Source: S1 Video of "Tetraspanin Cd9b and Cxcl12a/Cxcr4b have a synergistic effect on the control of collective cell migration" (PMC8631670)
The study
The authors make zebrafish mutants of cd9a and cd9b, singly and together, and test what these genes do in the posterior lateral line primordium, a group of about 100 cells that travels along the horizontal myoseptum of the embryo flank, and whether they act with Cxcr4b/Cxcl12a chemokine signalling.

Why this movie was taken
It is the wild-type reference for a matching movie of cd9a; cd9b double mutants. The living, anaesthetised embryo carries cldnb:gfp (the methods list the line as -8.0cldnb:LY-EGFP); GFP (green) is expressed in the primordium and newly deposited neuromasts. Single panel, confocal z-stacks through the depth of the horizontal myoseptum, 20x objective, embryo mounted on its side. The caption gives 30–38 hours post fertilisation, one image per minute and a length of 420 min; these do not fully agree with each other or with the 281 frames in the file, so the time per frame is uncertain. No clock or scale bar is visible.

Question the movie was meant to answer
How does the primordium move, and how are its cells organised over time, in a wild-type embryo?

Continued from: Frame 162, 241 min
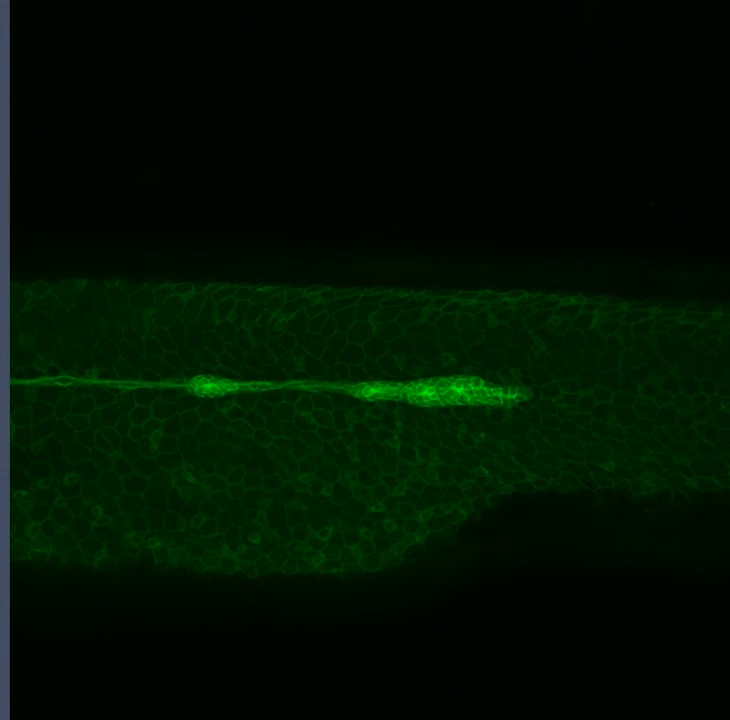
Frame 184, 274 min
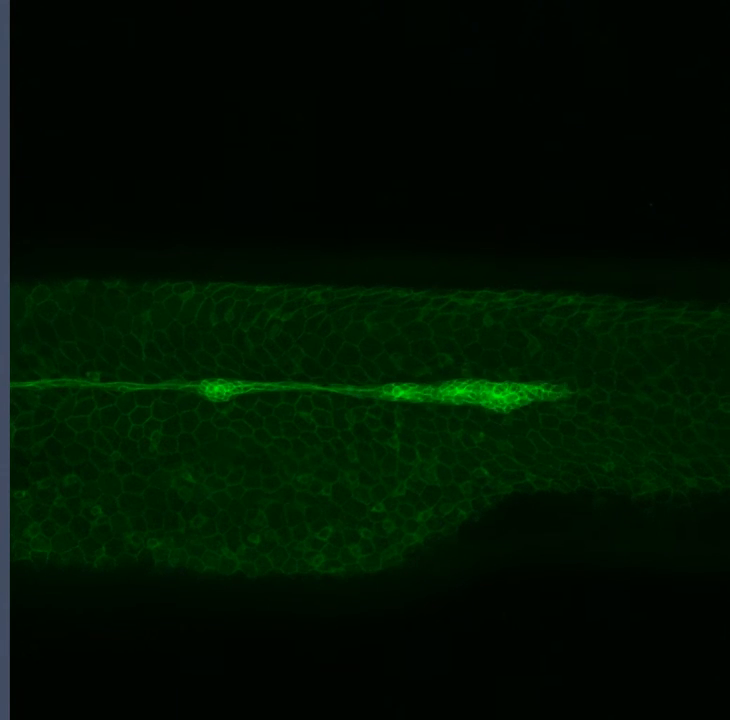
The main group is drawing further away from its second proto-neuromast, but that release has slowed no further. The second cluster's Cldnb:GFP focus covers about four-fifths of the distance of the foci ahead, as in the previous interval, and cells still bridge the lengthening, narrowing neck. A steady lag like this fits reduced motility plus towing through adhesion.

The first proto-neuromast rounds up further and creeps about a quarter as far as the tip until about 258 min, then less than a fifth, its slowest pace yet. It is close to being deposited, while its unbroken bridge lengthens and thins.

The main group's two foci keep pace with the tip, so the remaining rosettes still travel as units. The dorsal bulge flattens while a ventral one appears from about 258 min. That one hardly moves as the front focus draws level with it, as with the early ventral bulge. Some flank cells probably lag or change neighbours while leaders and rosettes move past, without breaking cohesion.

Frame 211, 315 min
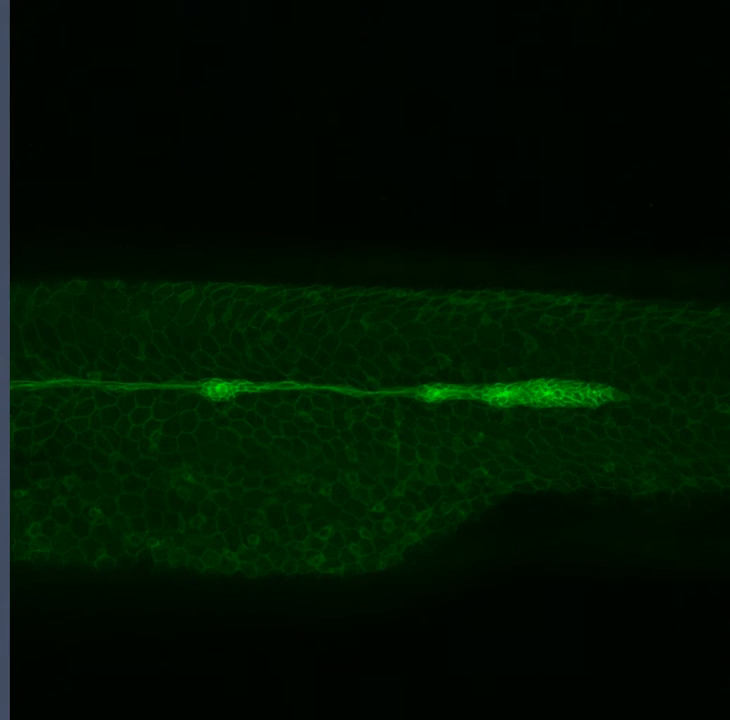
The first proto-neuromast has effectively come to rest. Its compact rosette gains only a few percent of the leading tip's distance, within measurement uncertainty of a stop against the stationary skin cells. It remains joined by an unbroken, lengthening chain, so deposition means losing motion, not severing contact. The chain now bends gently behind the second cluster, so it is probably not under strong tension, although the path it follows could also bend it.

The second proto-neuromast keeps an even pace and covers about three-fifths of the tip's distance. It is still being towed, probably while crawling weakly, and its neck lengthens but stays several cells wide.

The front fills out from a thin taper to a blunter end by about 288 min without losing pace on the rosette foci. The tip then runs about a third faster than the foci until about 306 min, so the leaders extend. The ventral bulge smooths out by about 302 min, consistent with flank cells rejoining the group. Beside the front focus, a round cell is replaced at about 309 min by two smaller outlines side by side, a division that leaves the rosette's motion unchanged.

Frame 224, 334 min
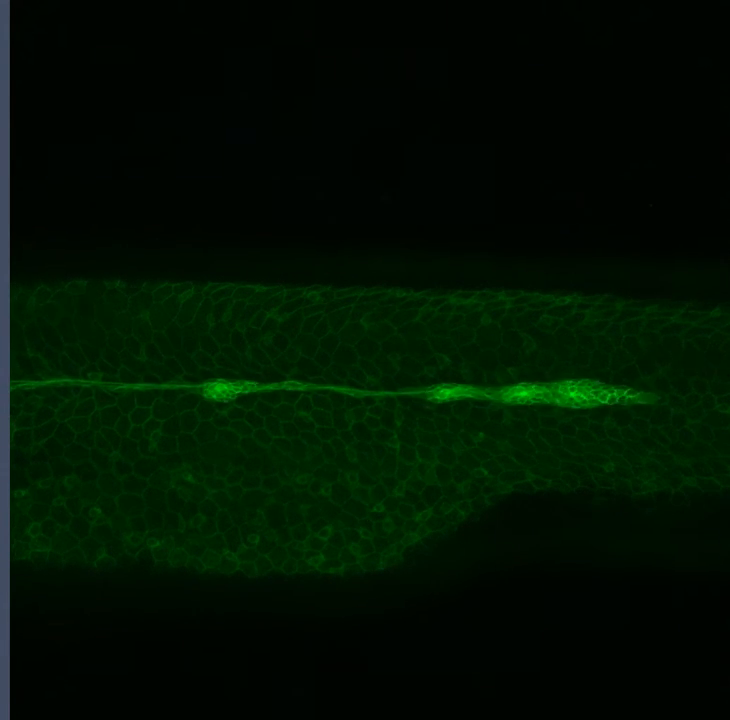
The main group may be starting to set apart its third rosette. Its rear Cldnb:GFP focus advances about three-quarters as far as the front focus, so their spacing grows, and from about 324–328 min a shallow waist forms between them. The waist is still many cells wide, so this is at most the start of separation; local crowding around the front focus could give the same outline, as passing bulges did before.

The blunt front narrows into a slender, tapered tongue by about 327 min. Its tip advances only as far as the front focus, at an even pace, so the leaders are probably rearranging into a thinner file and not surging ahead. The faint tip may partly have come into focus, but the tongue persists.

The second proto-neuromast now covers somewhat less than half of the tip's distance, a little slower than before, and its neck lengthens but holds. It is probably still towed as its own motility fades. The first stays essentially at rest, joined by an unbroken chain.

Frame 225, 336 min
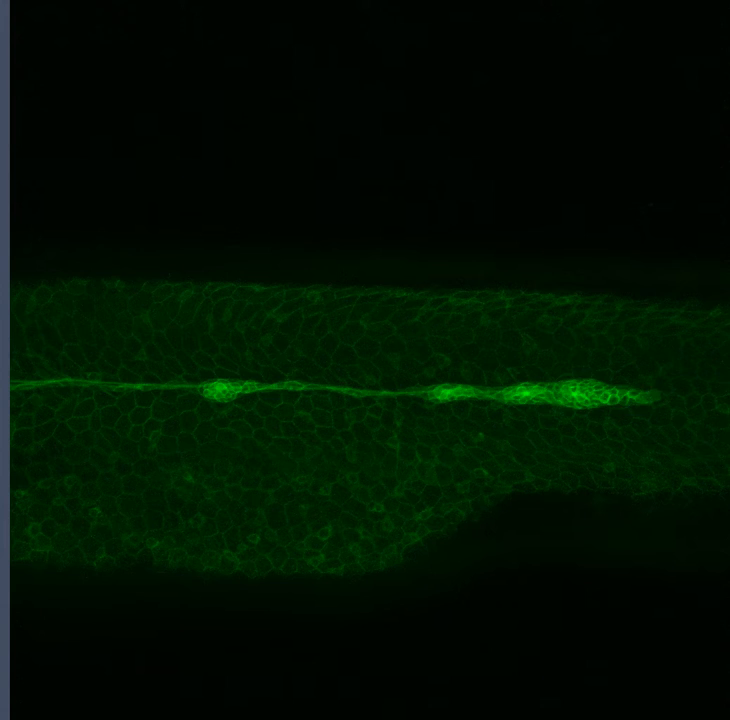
The main group keeps creeping tailward with no visible change in organisation. Its two Cldnb:GFP foci and its leading tip advance by well under a cell diameter, while the second proto-neuromast barely moves and the first stays at rest. The interval is too short to show whether the second cluster is slowing further or the third rosette is separating faster. The shallow waist between the two front foci persists, many cells wide, so it is not just a one-frame irregularity, but it still cannot be told from local crowding.

Membranes are crisper throughout, including in the skin, so this is image sharpness and not new junctional Cldnb:GFP. It shows small cell outlines packed around each bright focus, and more open polygonal outlines in the leaders ahead. That fits rosette cells with membranes gathered at a centre behind less constricted leaders, as known from other work, although apical constriction itself is not resolved.

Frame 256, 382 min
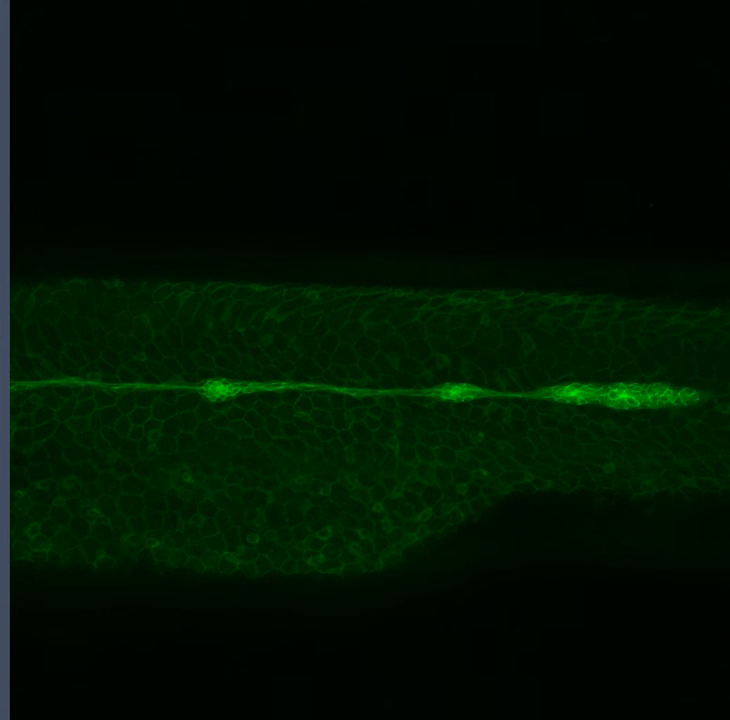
The second proto-neuromast is coming to rest. It covers less than a fifth of the leading tip's distance, nearly all before about 360 min, then stays in place. Its neck draws out into a thin, unbroken bridge, probably of future interneuromast cells. As with the first cluster, deposition means loss of motion under continued attachment. The first remains at rest.

The third rosette falls no further behind: its Cldnb:GFP focus moves as far as the front focus and the gap between them ends unchanged. The waist between them does not close, however, and narrows a little further, so it is not just passing crowding. This rosette is probably being set apart by cells drawing in around each centre before it loses speed. One of its ventral cells rounds up and at about 374–375 min is replaced by two smaller outlines, probably a division.

At the front, a leading cell is round from about 344 min and divides at about 351 min, when two smaller outlines with a partition replace it. Just before, between about 342 and 351 min, the tip gains only about two-thirds as much as the foci, and the slender tongue fills out; the tip then resumes a steady pace. This milder slowing resembles the earlier leader division and again suggests that followers generate traction.

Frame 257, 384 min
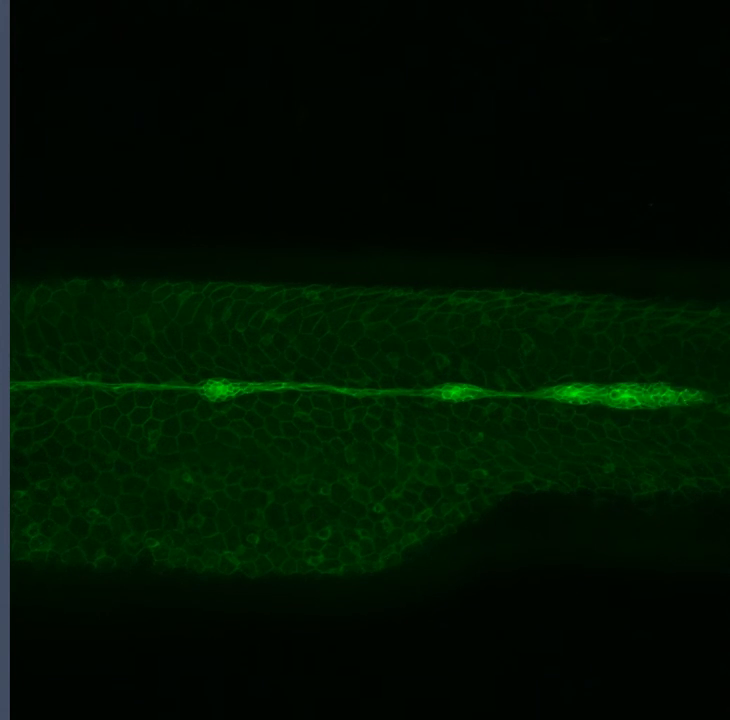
The primordium keeps creeping tailward with its organisation intact. The leading tip gains less than a cell diameter and ends in a slightly finer taper, probably a small extension by the leaders, although a change in focus at the faint tip could look the same. The two rosette foci marked by Cldnb:GFP hardly move and keep their spacing and the waist between them, so the third rosette is no nearer to release over this short step.

The second proto-neuromast stays in place, which agrees with its coming to rest, but two minutes cannot confirm a final stop. Its bridge remains unbroken and is only one or a few thin cell processes wide at its narrowest, as expected of future interneuromast cells drawn out along the path. The first proto-neuromast also stays at rest.

A rounded outline persists beside the front focus without a visible partition. It could be a cell preparing to divide or simply a rosette cell seen in cross-section.

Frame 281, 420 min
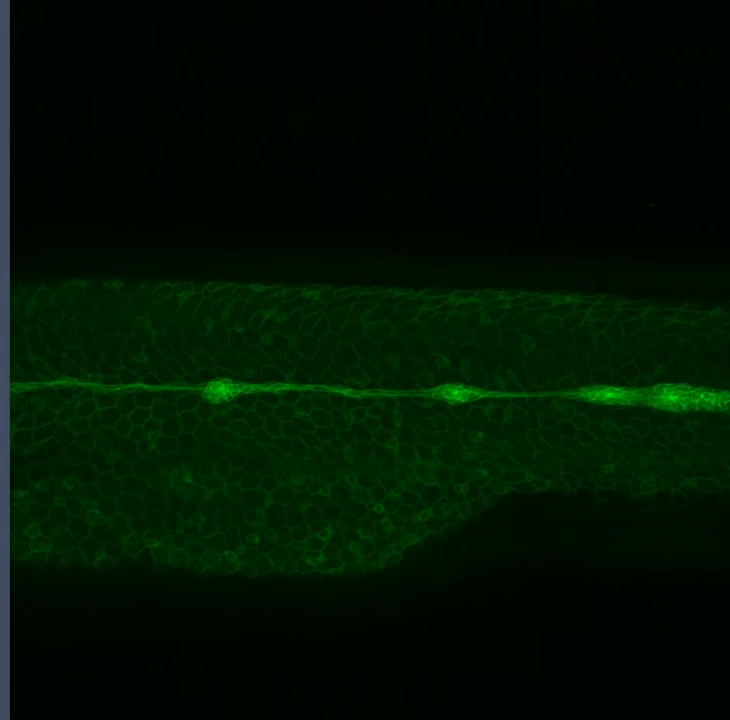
The main group is setting apart its third rosette further, while the second proto-neuromast has effectively come to rest. From about 387 min the rear Cldnb:GFP focus lags again, covering roughly three-quarters of the front focus's distance over the interval. Their spacing grows by about a fifth, and the waist that has persisted between them becomes clearly narrower, though still several cells wide. This resembles the start of the second release, but the movie ends before it can be followed.

The second proto-neuromast gains almost nothing against the skin cells, supporting the stop suspected earlier. Its bridge, probably of future interneuromast cells, lengthens by about two-fifths and thins without breaking. In this resting cluster a dorsal cell, round from about 394 min, is replaced at about 411 min by smaller outlines with a partition, so it probably divides after deposition. The first proto-neuromast stays at rest as a compact rosette.

Until about 402 min the front focus gains slightly on the leading tip, consistent with followers catching up; the leaders then leave the field, so their later pace is unknown. In this wild-type embryo, rosettes have so far been released one at a time from the rear, losing motion while remaining connected.

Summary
The wild-type primordium migrates tailward as one cohesive tissue and leaves rosettes behind one at a time from its rear. From other work, Cxcl12a sensing guides it, while Wnt and Fgf signalling separate leaders from rosette-forming followers. These activities are not visible here.

At 0 min it is a single compact group. A neck isolates the first proto-neuromast by about 64 min. That cluster is towed ever more weakly and is at rest by about 315 min. The second rosette lags slightly by 206 min, a neck forms from about 224 min, and its cluster stops after about 360 min. A third rosette is marked off by a waist from about 324–328 min, which never closes; it lags again from about 387 min but is still joined to the main group at the end. Each released cluster stays linked by a thin, unbroken chain, probably of future interneuromast cells.

Cells divide throughout: at least eight round up and are replaced by two smaller outlines. They lie at the leading tip (147, 351 min), in the main group and its rosettes, in the first cluster during release, and on the trailing strand. The front's shape alternates between blunt and tapered and flank bulges come and go, but cohesion never visibly fails. Absolute times are uncertain.

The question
The movie answers the question clearly for tissue movement and partly for cell organisation. The primordium advances past stationary skin cells at a nearly constant average pace (0, 102, 168 and 315 min), until its leaders leave the field after about 402 min. Cldnb:GFP foci, probably rosette centres, travel in line behind more open-shaped leaders (clearest at 168 and 336 min). They are then released in order from the rear (102, 315 and 420 min).

The movie does not resolve apical constriction, most individual cell paths, nuclei or forces, and it reports no chemokine signalling. One embryo with uncertain timing cannot define normal variation or show what Cd9 does.

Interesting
1. The front's average pace changes by only about 5% as rear rosettes are lost (0–402 min). Towing may cost little, or leaders and followers may share traction locally. I am fairly sure of the pace, not of the cause. Laser-cutting the neck and measuring front speed would test whether the rear acts as a drag.

2. Both times a foremost leader divides, the tip slows while the follower foci keep moving: almost to a halt at about 140–150 min, and more mildly at about 342–351 min. Followers probably generate their own traction; in other work, superficial and deep cells behind the front extend lamellipodia too [PMC7688310]. I am sure of the first pause and moderately sure of the second, because the faint tip could leave focus. Traction mapping, or mosaic Rac inhibition in followers, with a nuclear marker to time mitosis, would test this.

3. The first proto-neuromast creeps on for more than three hours after its neck forms, so towing may help set neuromast spacing. I am sure of the creep, but weak crawling could contribute. Cutting the bridge at about 136 min should stop a towed cluster early, and recoil of the cut ends would report tension.

4. A cell on the trailing strand rounds and divides in place at about 147–158 min, and both outlines flatten back into the strand. Cells left behind therefore still proliferate, which could help the chain lengthen without breaking. I am sure of the division, not of its effect on the chain. Blocking mitosis after deposition and watching for gaps would test it.

